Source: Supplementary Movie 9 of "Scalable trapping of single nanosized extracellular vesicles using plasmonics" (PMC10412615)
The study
The authors build a chip from a gold film patterned with nanoholes (about 160 nm wide, film 120 nm thick). The nanoholes are arranged in circular arrays, each with a hole-free central void region. An a.c. electric field applied perpendicular to the film is expected to drive electro-osmotic flow of the liquid along the surface. They ask how this affects nanosized particles, including extracellular vesicles.

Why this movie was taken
It is one of the particle-size tests, using 20 nm polystyrene beads at 10^8 particles/mL. There are no cells or vesicles. It is a fluorescence view from a microscope with an sCMOS camera; fluorescent beads should appear as bright spots. The regularly spaced dark discs are probably the void regions (4 to 25 µm across in the paper; size here not stated). The printed label "A.C." gives the state of the field. Single panel; no clock or scale bar is visible in the supplied frames. The field frequency, frame interval and substrate for this movie are not stated.

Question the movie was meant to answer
How do 20 nm beads behave over the patterned surface with the a.c. field off and on, where are they seen, and over what time?

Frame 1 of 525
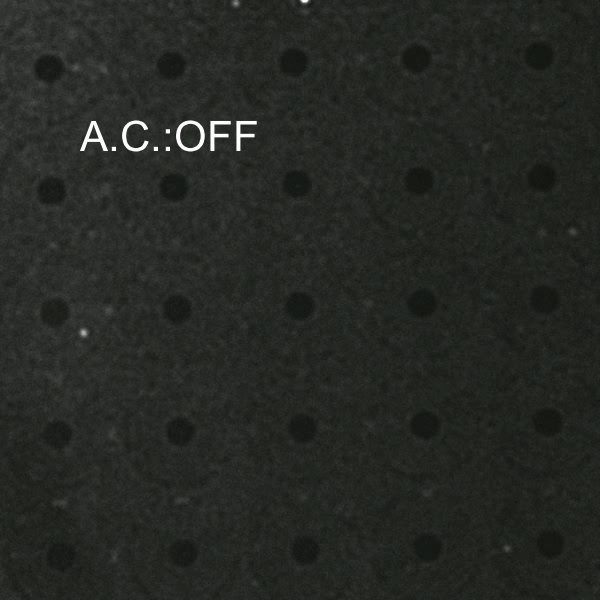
The system is a dilute suspension of 20 nm polystyrene beads in liquid over a perforated gold film, a non-living stand-in for the smallest extracellular particles. Beads this small should diffuse at roughly 20 µm²/s in water, and at 10^8 per mL they lie on average about 20 µm apart, so without help few would reach any given spot and none should stay there. An a.c. field is expected to change that: near the nanoholes it gains a component along the surface, which pushes on the ions of the electrical double layer and drags liquid along the film. Around a ring of holes, the opposing flows could meet over the hole-free void and deliver beads there. The test is whether beads this small are carried and held against their strong Brownian motion.

At this moment the field is off and the beads show no preference for the voids. Every void is dark, probably because unbroken gold passes less background light than the perforated film around it. The few bright spots lie between voids; they may be beads, clumps or stuck particles, which one frame cannot separate. Many free beads may be too dim, out of focus or blurred by diffusion to see. This is the baseline.

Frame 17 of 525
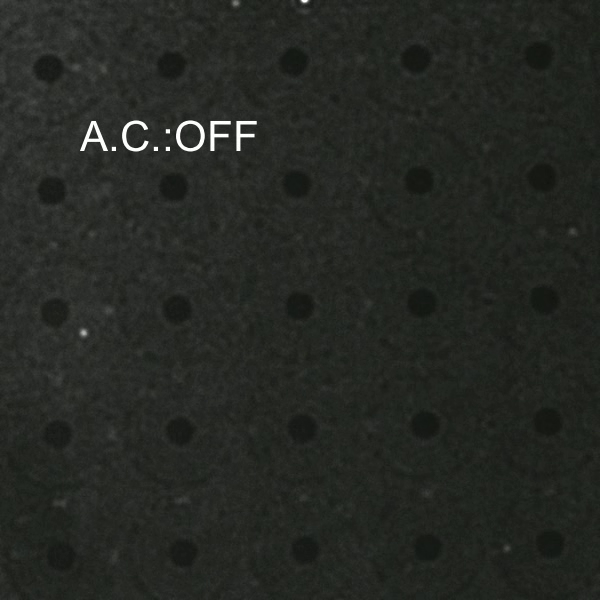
With the field still off, the suspension shows no visible change: no bead gathers at any void, and nothing shows liquid streaming along the film. That is expected if diffusion alone moves the beads, since it has no preferred direction.

The interval does help identify the bright spots. Each stays in place, including the brightest one beside a void near the left edge. A free 20 nm bead should wander about 9 µm along the film in one second, so unless these frames span only a very short time, the spots are not free beads. They are probably beads or clumps stuck to the gold, or defects that let light through. Some fainter marks recur at similar positions between neighbouring voids, which suggests they belong to the film pattern. The freely diffusing beads therefore remain unseen, and empty-looking voids do not prove that no bead passes over them.

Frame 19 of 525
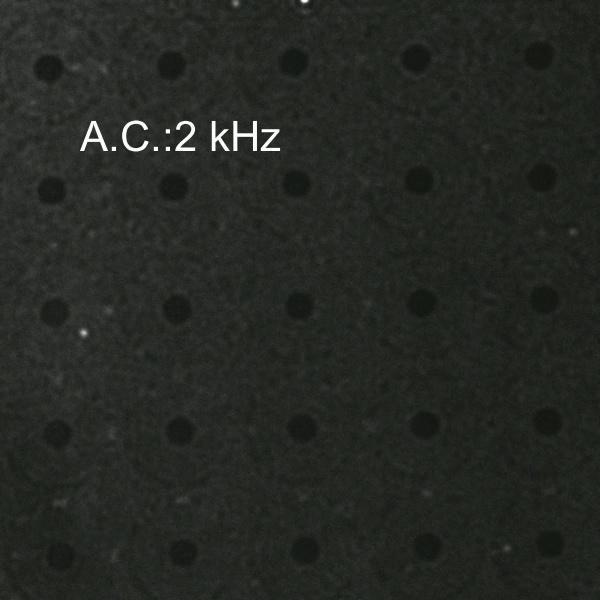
The a.c. field has just come on, at 2 kHz by the label, but the beads show no response yet: every void is still dark. The bright spots also keep their places, which fits particles stuck to the gold or film defects, though the field-on record so far amounts to a single new picture, a very short test.

If the expected mechanism operates, the flow itself should start almost at once. When the field reverses, the double-layer charge reverses too, so the push on the liquid keeps its direction and gives a steady flow rather than a mere back-and-forth. Over about 10 µm, viscosity spreads such motion through water in roughly 0.1 ms.

Bead build-up should be slower, because beads about 20 µm apart must first be carried in; at a guessed 10 µm/s, that takes about 2 s. The empty voids therefore probably reflect this delivery delay and do not yet argue against trapping.

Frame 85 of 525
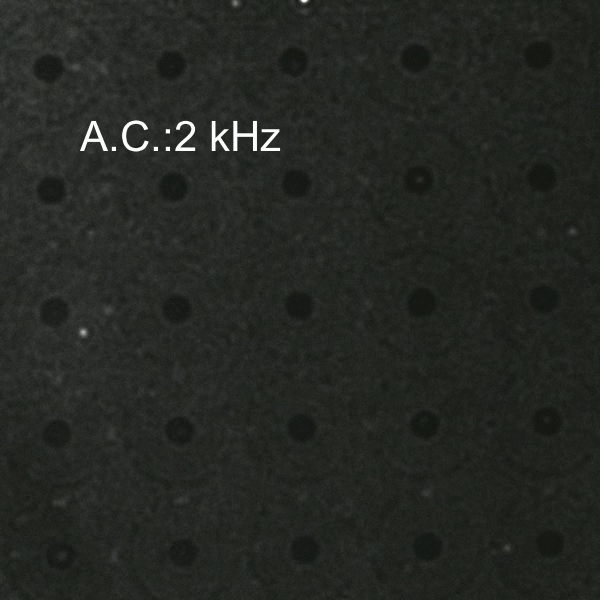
The 20 nm beads are now collecting in the voids, the first sign that the field carries them there. Spots have appeared inside about six of the 25 voids. The lower-left void and the fourth void of the second row gain theirs first, almost together and some 12 to 14 frames after the field came on; the others follow singly and most voids remain empty. This staggered filling fits the delivery delay: the flow probably starts everywhere together, but each void must wait for one of the sparse beads to come within reach.

The two earliest spots have already brightened, each to at least twice its first level, so their traps probably took a second and perhaps a third bead. They stay near their void centres and shift slightly, which suggests confined beads rather than ones fixed to the gold. Probably inward flow from the surrounding holes opposes their outward diffusion. Converging liquid must also turn upward, however, so something else must keep the beads close to the film; in a related chip that force is modelled as the pull between the bead's double-layer charge and its image in the conducting film (PMC13002945). Sticking is not excluded; switching the field off would test it.

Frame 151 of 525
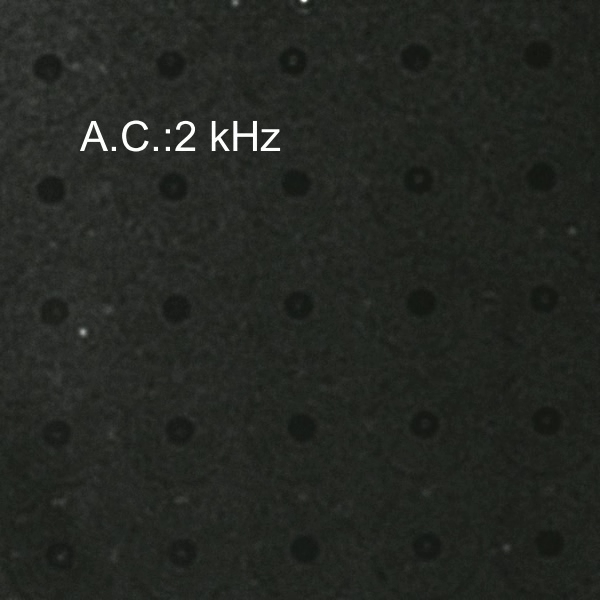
The field keeps delivering 20 nm beads to the voids and keeps them there: about 16 of the 25 now hold a central spot, up from about six. New spots appear one void at a time, scattered across the array. Each arrives abruptly, from nothing to a near-steady brightness within one or two recorded pictures, and at a similar brightness from void to void. A focus or optical effect should brighten identical neighbouring voids together, so arrival of individual particles fits better, and the similar first steps suggest single beads more than clumps of mixed size.

If arrivals are random and independent, 16 filled voids imply about one arrival per void, some 25 beads in all. The summed brightness of the voids gives a similar figure, about 22 times one first step. Several voids therefore already hold more than one: the third void of the top row has nearly tripled since its first bead.

Several spots shift within their void, as in the row above the bottom one, while bright spots outside the voids stay fixed. This strengthens the case for loose confinement over sticking: the beads probably still jostle by Brownian motion while inward flow returns them. What stops them rising with the flow remains untested.

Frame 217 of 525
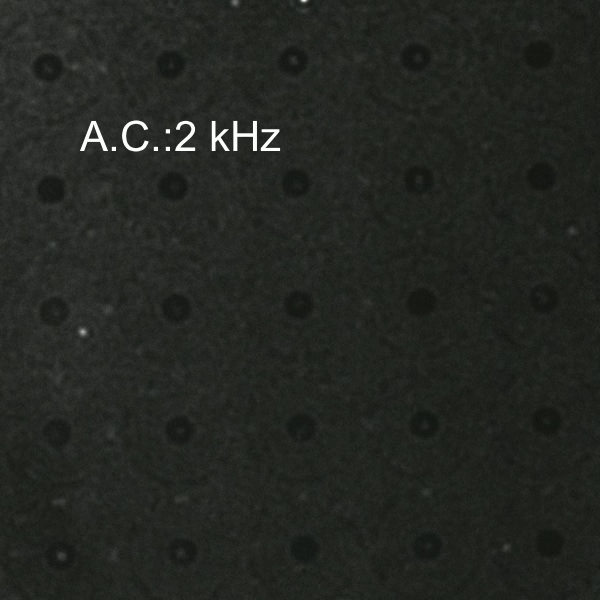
The field is still delivering beads, now often to voids that already hold one: about 19 of 25 contain a spot, up from about 16, while several occupied voids step up in brightness. The middle void of the second row was empty, gained a spot early in the interval and then kept it. In the bottom row the left void brightens by more than half, and the first and fourth voids of the top row at least double. Fewer new voids filled this time, but that need not mean slower delivery: the summed void brightness rises from about 22 to 32 first-bead steps, much as before, because random arrivals increasingly land in occupied voids.

The fourth spot of the second row changes between a compact spot and a small ring while staying near its void centre. Its brightness is about twice that of a newly arrived bead, so two beads jostling in one trap is a likely reading, though bobbing through focus could contribute; either favours loose trapping over firm sticking. Three of the six empty voids lie in the right-hand column; chance could explain this, though dimmer illumination there might hide weak beads.

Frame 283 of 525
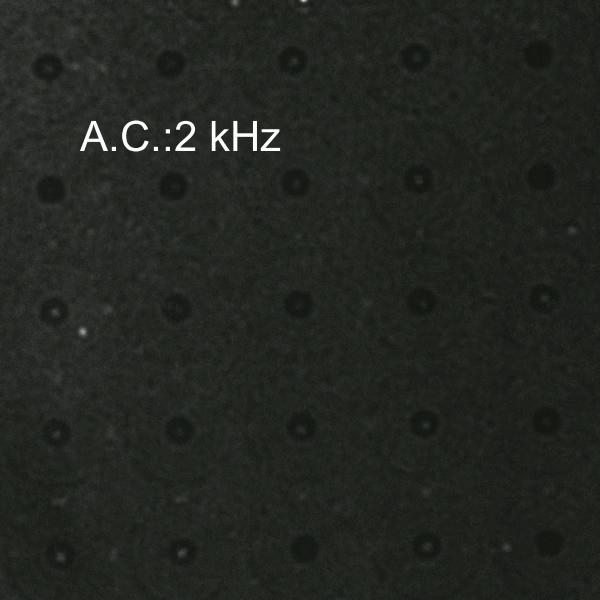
The field goes on delivering beads, but nearly all now join traps that are already occupied. Only one new void fills, the fourth in the third row, giving about 20 of 25. Yet the summed void brightness climbs from about 32 to 46 first-bead steps, the largest gain so far. The left void of the third row rises about threefold, the second void of the bottom row doubles, and several others in the lower rows step up in the same way. Local depletion of beads is therefore not seen, and one new void out of six is within chance.

The fixed particles outside the voids slowly fade over the same period, probably by bleaching, so better focus or stronger light cannot explain the rise. Other traps, such as the second void of the top row, keep the brightness of their first arrival, as expected if no second bead has reached them. A trap at 2 kHz evidently does not close once it holds a bead.

No occupied void has clearly emptied, so inward flow and whatever holds beads near the gold still outcompete diffusion. Three right-column voids remain empty, but others in that column show spots, which weakens my suggestion that dim illumination hides beads there.

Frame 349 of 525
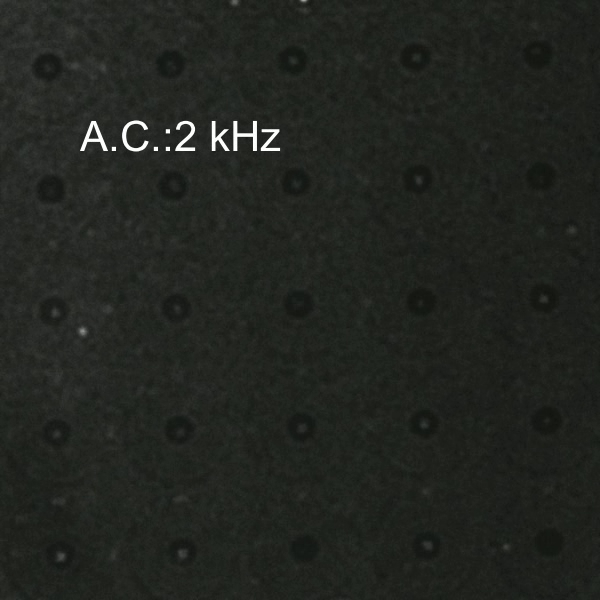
The field keeps delivering beads and fills three more voids late in the interval: the left and right voids of the second row and the top-right void each gain a faint but lasting spot, bringing the count to about 23 of 25. The top-right spot first sits off centre. At the earlier pace about two of the six voids empty at frame 217 should still be empty, and two are, so chance alone explains the pause in newly filled voids. Neither bead depletion nor faulty voids is needed. The bottom-row middle and right voids stay uniformly dark, which supports reading the spots elsewhere as particles.

Occupied traps also gain. In the third row, the second void's spot about doubles early in the interval and holds that level, as expected if a second bead joined; the summed void brightness rises from about 46 to 63 first-bead steps. By contrast, the right void of the fourth row has kept its first brightness since before frame 85, so a lone bead can be held for hundreds of frames. Spots go on shifting around their void centres, which favours loose confinement, although only switching the field off can rule out sticking.

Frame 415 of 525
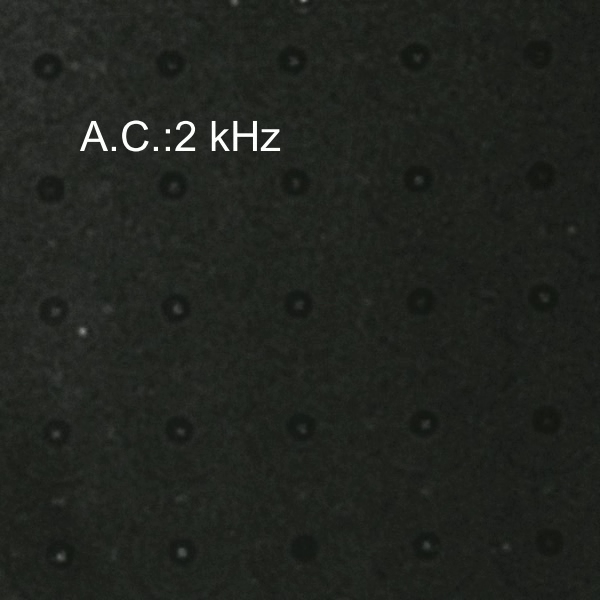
The field fills one more void and keeps adding beads to the rest. The bottom-right void gains a faint, lasting central spot early in the interval, so about 24 of 25 voids are now occupied and the bottom-middle void is the only blank. None has clearly emptied. Delivery has not slowed: the summed void brightness rises from about 63 to 80 first-bead steps.

Most of the change is within voids already occupied. In the third row, the middle void's faint single-step spot about triples and becomes compact, and the second void doubles again toward the end, as expected if more beads joined them. The second spots of the top two rows and the third spot of the top row also gain brightness; the last broadens as it does so, which fits several beads sharing a trap. Traps brighten at different moments while the fixed particles nearby keep fading, so neither a focus drift nor a change in light would produce this.

Not every trap gains: the right voids of the second and fourth rows keep the level of a single arrival. Random delivery would leave just such differences. Sticking still needs the field-off test.

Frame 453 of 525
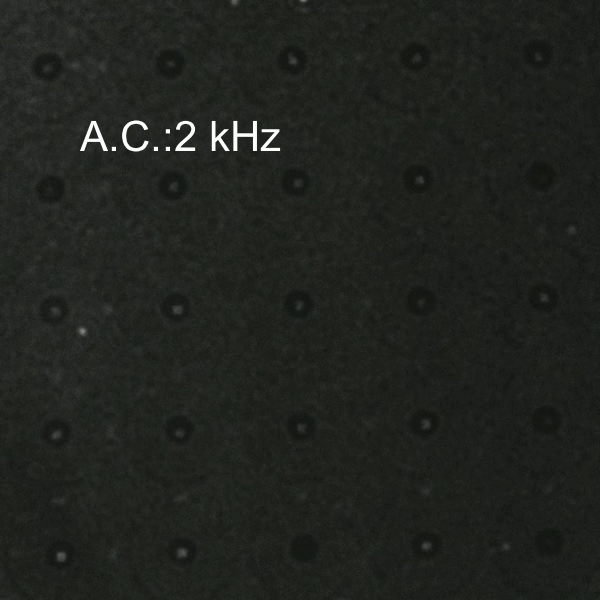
The field is still trapping beads, though no new void fills: about 24 of 25 hold a spot and the bottom-middle void remains blank. The top-right void, which already held a faint spot, about doubles partway through the interval, as if a second bead joined. The third void of the top row and the left void of the fourth row also hold brighter spots. In units of a first arrival, the voids together now carry roughly 90 beads, ranging from one in the dimmest traps to perhaps eight in the two brightest, at the left of the bottom row. With a mean near 3.5 per void, chance should leave about one void empty, so the blank one need not be faulty.

Beads already held keep moving but do not escape. In the fourth row, the second void's spot changes shape and wanders more than most, while the first spot shifts around its centre; fixed particles outside the voids wander far less. That nearby control argues against focus drift and supports Brownian motion against inward flow, although several beads in one trap and noise both contribute to such shapes. With the field still on, release remains untested.

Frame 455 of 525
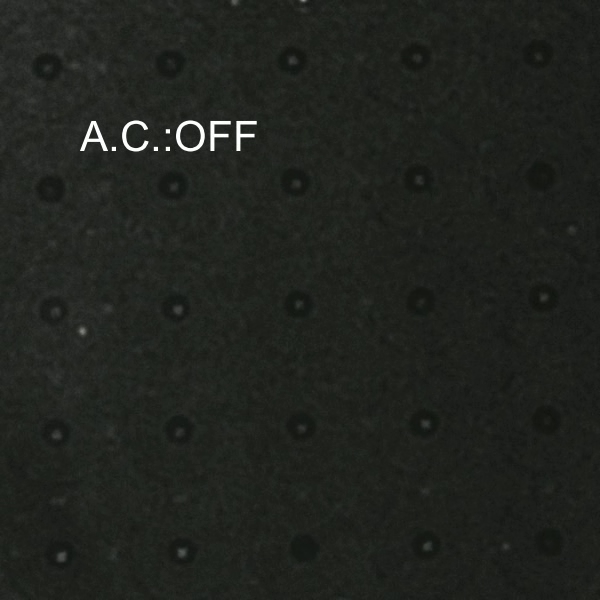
The field has just been switched off by the label, but the beads have not yet had a chance to show a response: this frame repeats the last picture recorded with the field on, so every occupied void still holds its spot and the bottom-middle void is still blank. Nothing here can be read as delayed release or as sticking.

This starts the release test. Without the field, nothing should push on the double-layer ions, and viscosity should stop the flow in well under a millisecond, leaving only diffusion and any attraction to the gold. A free 20 nm bead near the surface would need roughly 0.05 s to wander 2 µm and 0.3 s to wander 5 µm. Loosely held beads should soon disperse, and bright spots that hold several beads should break apart; spots that persist would point to sticking, as with the fixed particles outside the voids.

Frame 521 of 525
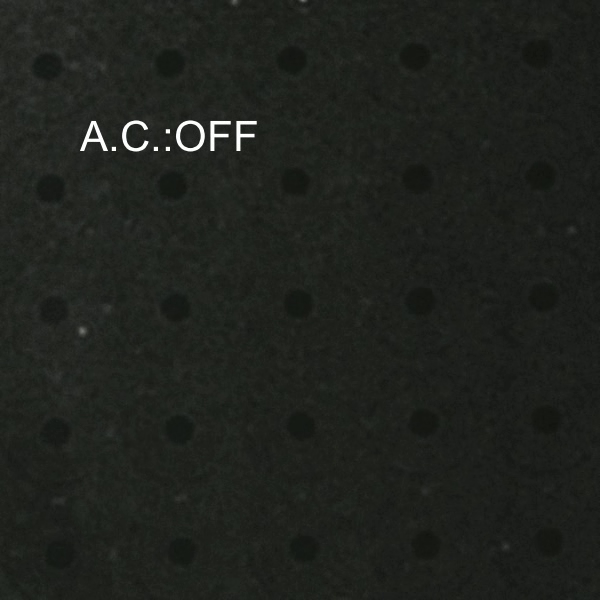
Switching the field off has released the beads, and they can be watched leaving. In the first new picture after the switch, nearly every compact spot has broken up or faded. The brightest ones, at the left of the bottom row and second in the third row, split into several separate specks, which then stray irregularly out of the void and over the surrounding perforated film, as diffusing particles should. Specks stay visible for some 20 to 25 frames, most beyond the void edge after the first few pictures, and then fade out; by the end all voids are dark.

This is the missing test: the captured beads were not stuck to the gold. It also shows that the bright spots held several particles rather than one clump, and each straying speck is nearly as bright as a first arrival, so these are probably single beads. Photobleaching is excluded because the beads are seen elsewhere, and the bright particle beside the third-row void remains, so neither focus nor illumination was lost.

Without inward flow, Brownian motion probably scatters the beads sideways and finally upward out of focus. Whatever kept them near the film must also depend on the field, or be too weak to hold them alone; in the related chip's model it is driven by the a.c. field (PMC13002945). Filling took hundreds of frames because sparse beads had to be brought from afar, whereas escape requires diffusion over only a short distance. No void refills, as expected without delivery.

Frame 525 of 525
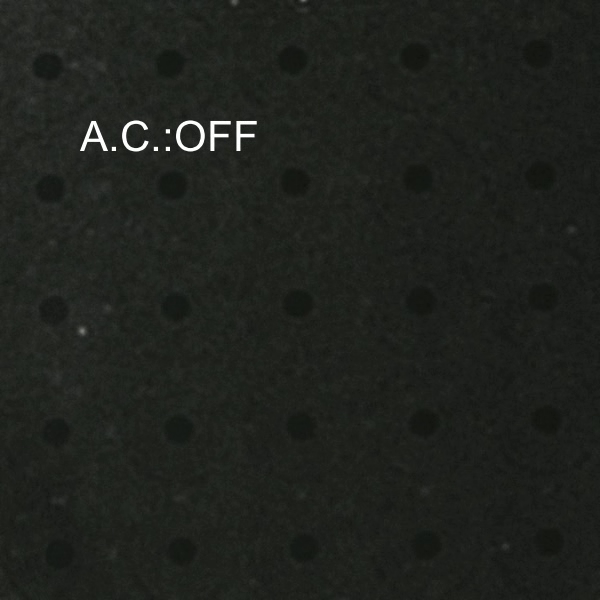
The suspension shows no further change: with the field off, all 25 voids stay dark, and no bead visibly returns. The specks that strayed over the film after release are gone too, probably diffused up and away. The system has gone back to its starting state, in which diffusion spreads the sparse beads with no preference for the voids. The particle beside the left void of the third row keeps its place, as it has throughout, so it is probably stuck to the gold, unlike the released beads.

Over one off-on-off cycle, the beads gathered in the voids only while the field was on, in separate steps that left most traps with several, and dispersed quickly afterward. This fits delivery and confinement by electro-osmotic flow, although the flow itself was never seen. The movie leaves open what kept the beads near the film, the exact number of beads in each trap, and whether the same voids would refill. Without a frame interval, none of these times can be given in seconds.

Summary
The system is a suspension of 20 nm beads, non-living stand-ins for tiny extracellular particles, over a perforated gold film. With the field off (frames 1–17), diffusion spreads the sparse beads and none gathers at the voids. Once the 2 kHz field is on (from frame 18), it probably drives ions of the electrical double layer along the gold, dragging liquid inward from the surrounding holes. That flow would carry beads to each void and oppose their outward diffusion.

The first beads settle about 12 frames after the switch. About 6 of 25 voids hold a spot by frame 85, 16 by frame 151, 19 by frame 217, 20 by frame 283, 23 by frame 349 and 24 by frame 415; the bottom-middle void never fills. Most voids then brighten in steps, while fixed particles fade, so beads go on arriving at a nearly steady rate and share traps. Taking a first arrival as one bead, the voids hold roughly 9 beads at frame 85, 46 at frame 283 and 90 at frame 453. After the field goes off (label at frame 455), the first new picture shows spots breaking up; the brightest split into several specks that stray over the film and vanish.

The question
The movie answers most of this. It clearly shows where beads gather and that gathering depends on the field: the voids are empty at frame 1, 24 of 25 hold a near-central spot at frame 453, and all are dark at frame 525. Half the voids are occupied by about frame 123, some 105 frames after the switch. Release begins within one recorded picture and specks are gone from most voids within about 10 frames. The fixed bright particle beside the third-row left void remains visible, so lost focus or light cannot explain the emptying.

Incoming beads and liquid flow are not seen, so the transport route is inferred. There is no frame interval for times in seconds, the file repeats pictures (about 219 distinct in 525 frames), and there is only one on-off cycle.

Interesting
1. At 2 kHz the traps do not stop at one bead: most collect several, perhaps eight in the fullest, in steps of similar size. I am confident of several and less sure of exact counts. Another movie of the study labels two larger beads in one trap at 2.5 kHz and one after the frequency is raised to 3.5 kHz. Raising the frequency here would show whether weaker flow limits 20 nm beads to one per trap.

2. Delivery shows no depletion. The number of empty voids at each time is close to that expected if beads arrive at random, and a mean of about 3.5 per void should leave about one blank, as seen. I am fairly sure of this. Repeating the cycle would test it: a faulty void should stay empty each time, whereas chance should change which one does.

3. Beads held for hundreds of frames leave at once and separately, so they neither stuck to the gold nor clumped permanently. Whatever kept them near the film is probably field-dependent or weak; a related chip is modelled with a field-driven image-charge attraction (PMC13002945). I am confident of the release and unsure of the force. Varying salt, voltage and frequency would probe it; repeating the test with vesicles would show whether their membrane proteins make them stick.

